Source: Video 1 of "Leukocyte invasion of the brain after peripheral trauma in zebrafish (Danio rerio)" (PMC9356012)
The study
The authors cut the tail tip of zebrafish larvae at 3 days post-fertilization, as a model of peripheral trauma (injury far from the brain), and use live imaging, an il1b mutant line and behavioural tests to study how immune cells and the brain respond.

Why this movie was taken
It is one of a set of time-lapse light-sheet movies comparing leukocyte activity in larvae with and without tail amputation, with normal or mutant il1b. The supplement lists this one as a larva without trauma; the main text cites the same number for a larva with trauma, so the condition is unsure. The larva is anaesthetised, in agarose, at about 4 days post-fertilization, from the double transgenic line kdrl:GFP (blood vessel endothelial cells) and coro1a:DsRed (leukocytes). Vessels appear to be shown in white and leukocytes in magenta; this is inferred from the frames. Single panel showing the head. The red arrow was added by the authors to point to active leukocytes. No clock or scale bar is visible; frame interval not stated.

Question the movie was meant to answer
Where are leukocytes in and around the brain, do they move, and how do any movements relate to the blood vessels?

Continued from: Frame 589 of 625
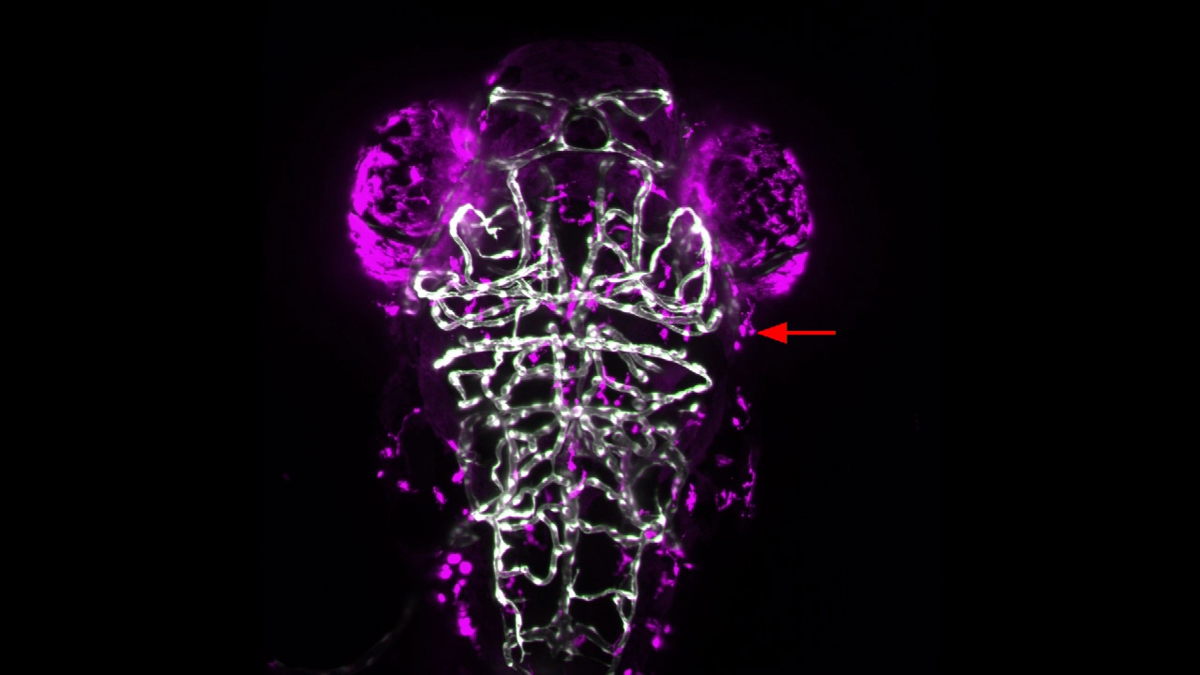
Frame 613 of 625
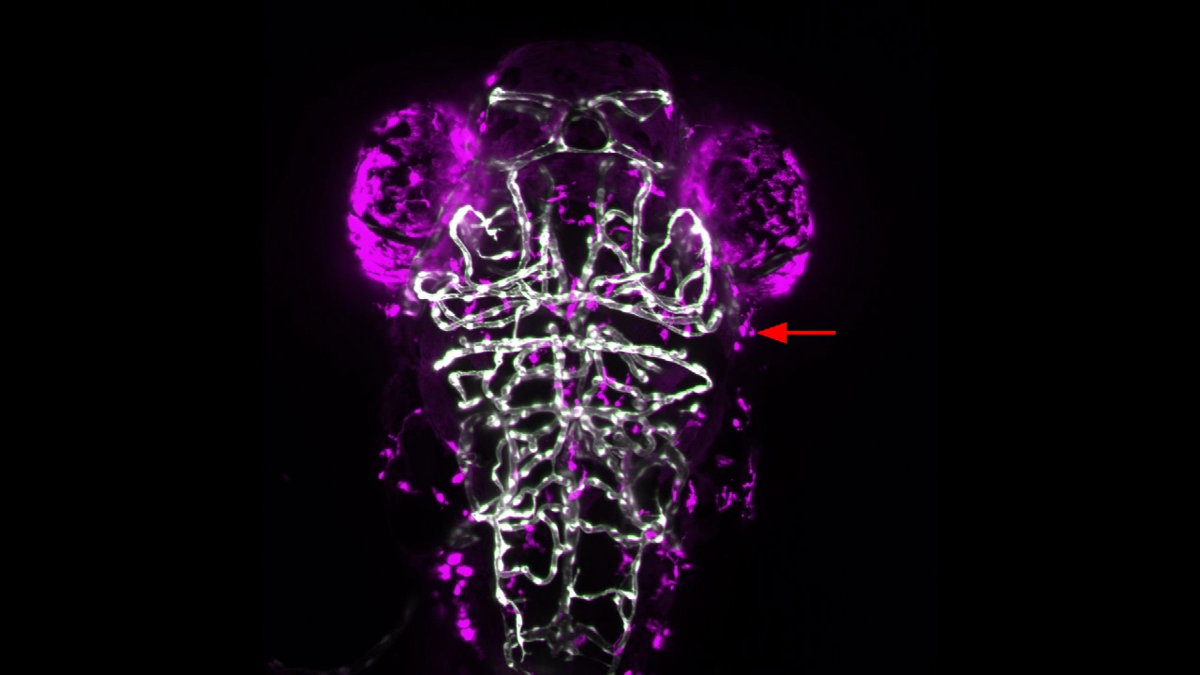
The leukocytes stay resident, but many of them differ a little at once, outside and inside the brain, more than in earlier single steps. The head also shifts slightly at that moment, so a longer gap or a repositioning may make slow reshaping look sudden. The clearest changes are beside the posterior hindbrain, opposite the arrow: the forward cells that had become smooth and spherical turn more angular and press together by the end, while the larger leukocyte at the rear narrows and looks more divided. They are probably spreading and contracting in place. This partial reversal makes rounding for division or from lasting stress less likely.

In the front of the midbrain, the hooked process near the midline looks thinner and more beaded, and a narrow gap again separates it from the cell it had reached. The cell, probably a microglial cell or macrophage, may be retracting part of it, although a tilt out of depth could also break up its outline.

The arrowed group and hindbrain branched cells keep their sites. A brief coro1a signal in a faint vessel ahead of the posterior cluster is probably a cell carried in the blood, but it cannot be tracked. No entry into the brain is visible.

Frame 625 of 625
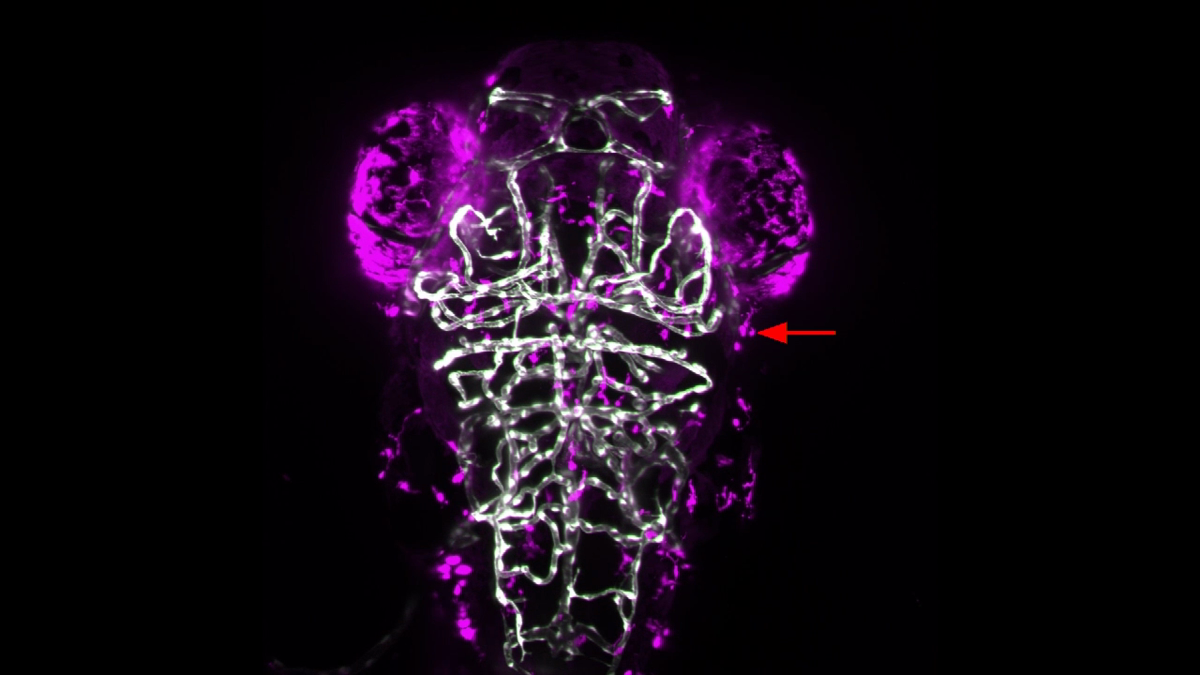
The leukocytes end the movie still resident, with small changes in shape. In the posterior hindbrain cluster opposite the arrow, the forward cells become a little flatter and smoother in outline but stay grouped. In the posterior vessel loop, the brain leukocyte's rearward foot spreads into a fainter, patchy fan. This is seen only in the last image, so it could be a new protrusion or a brief shift in depth. The branched hindbrain cells and the arrowed group hold their sites, and the endothelial network is unchanged.

Across the whole movie, most leukocytes in and beside the brain extended and retracted protrusions in place. There were exceptions: one probably crawled inside a midbrain vessel, with pauses, before disappearing, and two outside the brain, behind the eye and beside the ear, crawled short distances. None was seen crossing a vessel wall or entering brain tissue. That fits surveillance of tissue and vessels rather than recruitment, but with the injury status and frame interval uncertain, it cannot by itself show whether tail trauma or Il1b alters this behaviour.

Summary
A vascular network and a leukocyte population share this larval head. Kdrl:GFP marks endothelial tubes, whose layout persists from frame 1 to 625. Coro1a:DsRed marks leukocytes of several kinds; the branched cells within the brain are probably microglia or macrophages. Most leukocytes keep their sites and reshape in separate episodes, probably by actin-driven protrusion and retraction. A few travel. A leukocyte fills a fork of the medial midbrain vessel by 189, passes into the forward segment by 239, advances again by 313 and is gone at 339. Behind the eye opposite the arrow, a cell stretches from 139, crawls about two and a half cell widths onto a branched neighbour by 239, then stops. A leukocyte beside the ear on that side leaves its neighbour by 501. In the midbrain, a cell hooks a process forward by 239, empties its body into it by 289 and then holds a crescent that later kinks. A second midbrain process reaches another leukocyte by 467. Cells beside the posterior hindbrain join by 213 and separate by 501. The movie holds only about 50 separate images, each repeated for about 12 frames, and their real spacing is unknown.

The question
The movie answers the question mostly. Leukocytes lie among midbrain and hindbrain vessels, behind the eyes, around the ears and beside the hindbrain (frame 1). They move mainly by changing shape; the arrowed group reshapes but stays put (frame 339). One leukocyte probably moved along the inside of a vessel, about four vessel widths in steps (frames 189 to 327), while several single-image signals in vessels suit cells carried in blood. No wall crossing or brain entry is visible, though fast cells could be missed. The injury status remains uncertain. In the companion movie labelled as injured, arrowed leukocytes travel between sites, and overlap of leukocyte signal between successive images is lower (median about 0.80, against 0.88 here). The movie labelled as an il1b mutant without trauma is near 0.88. That fits this larva being the uninjured one, but each condition is a single animal and no cause is shown.

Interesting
First, the vessel leukocyte pauses at a fork, squeezes through and pauses again. A cell free in the blood should not linger, so it is probably adhering and crawling, as patrolling monocytes do in mammals (PMC8485030). I am fairly confident that it lies inside, because its outline matches the lumen at each stop. Faster three-dimensional imaging with neutrophil and macrophage markers would test this.

Second, the midbrain crescent forms by extension of a process and then transfer of the body into it. The cell could be wrapping around debris or a dying neighbour. I am confident of the reshaping but not of uptake; a microglial reporter with apoptosis and phagosome markers would test it.

Third, along the front of the ear opposite the arrow, a thin, beaded leukocyte process or chain lengthens in two steps, by about 139 and 339, then holds to 625. It could follow an unlabelled nerve or lymphatic vessel. The lengthening is clear, its nature uncertain. Membrane-labelled macrophages imaged with nerve or lymphatic markers would test this.

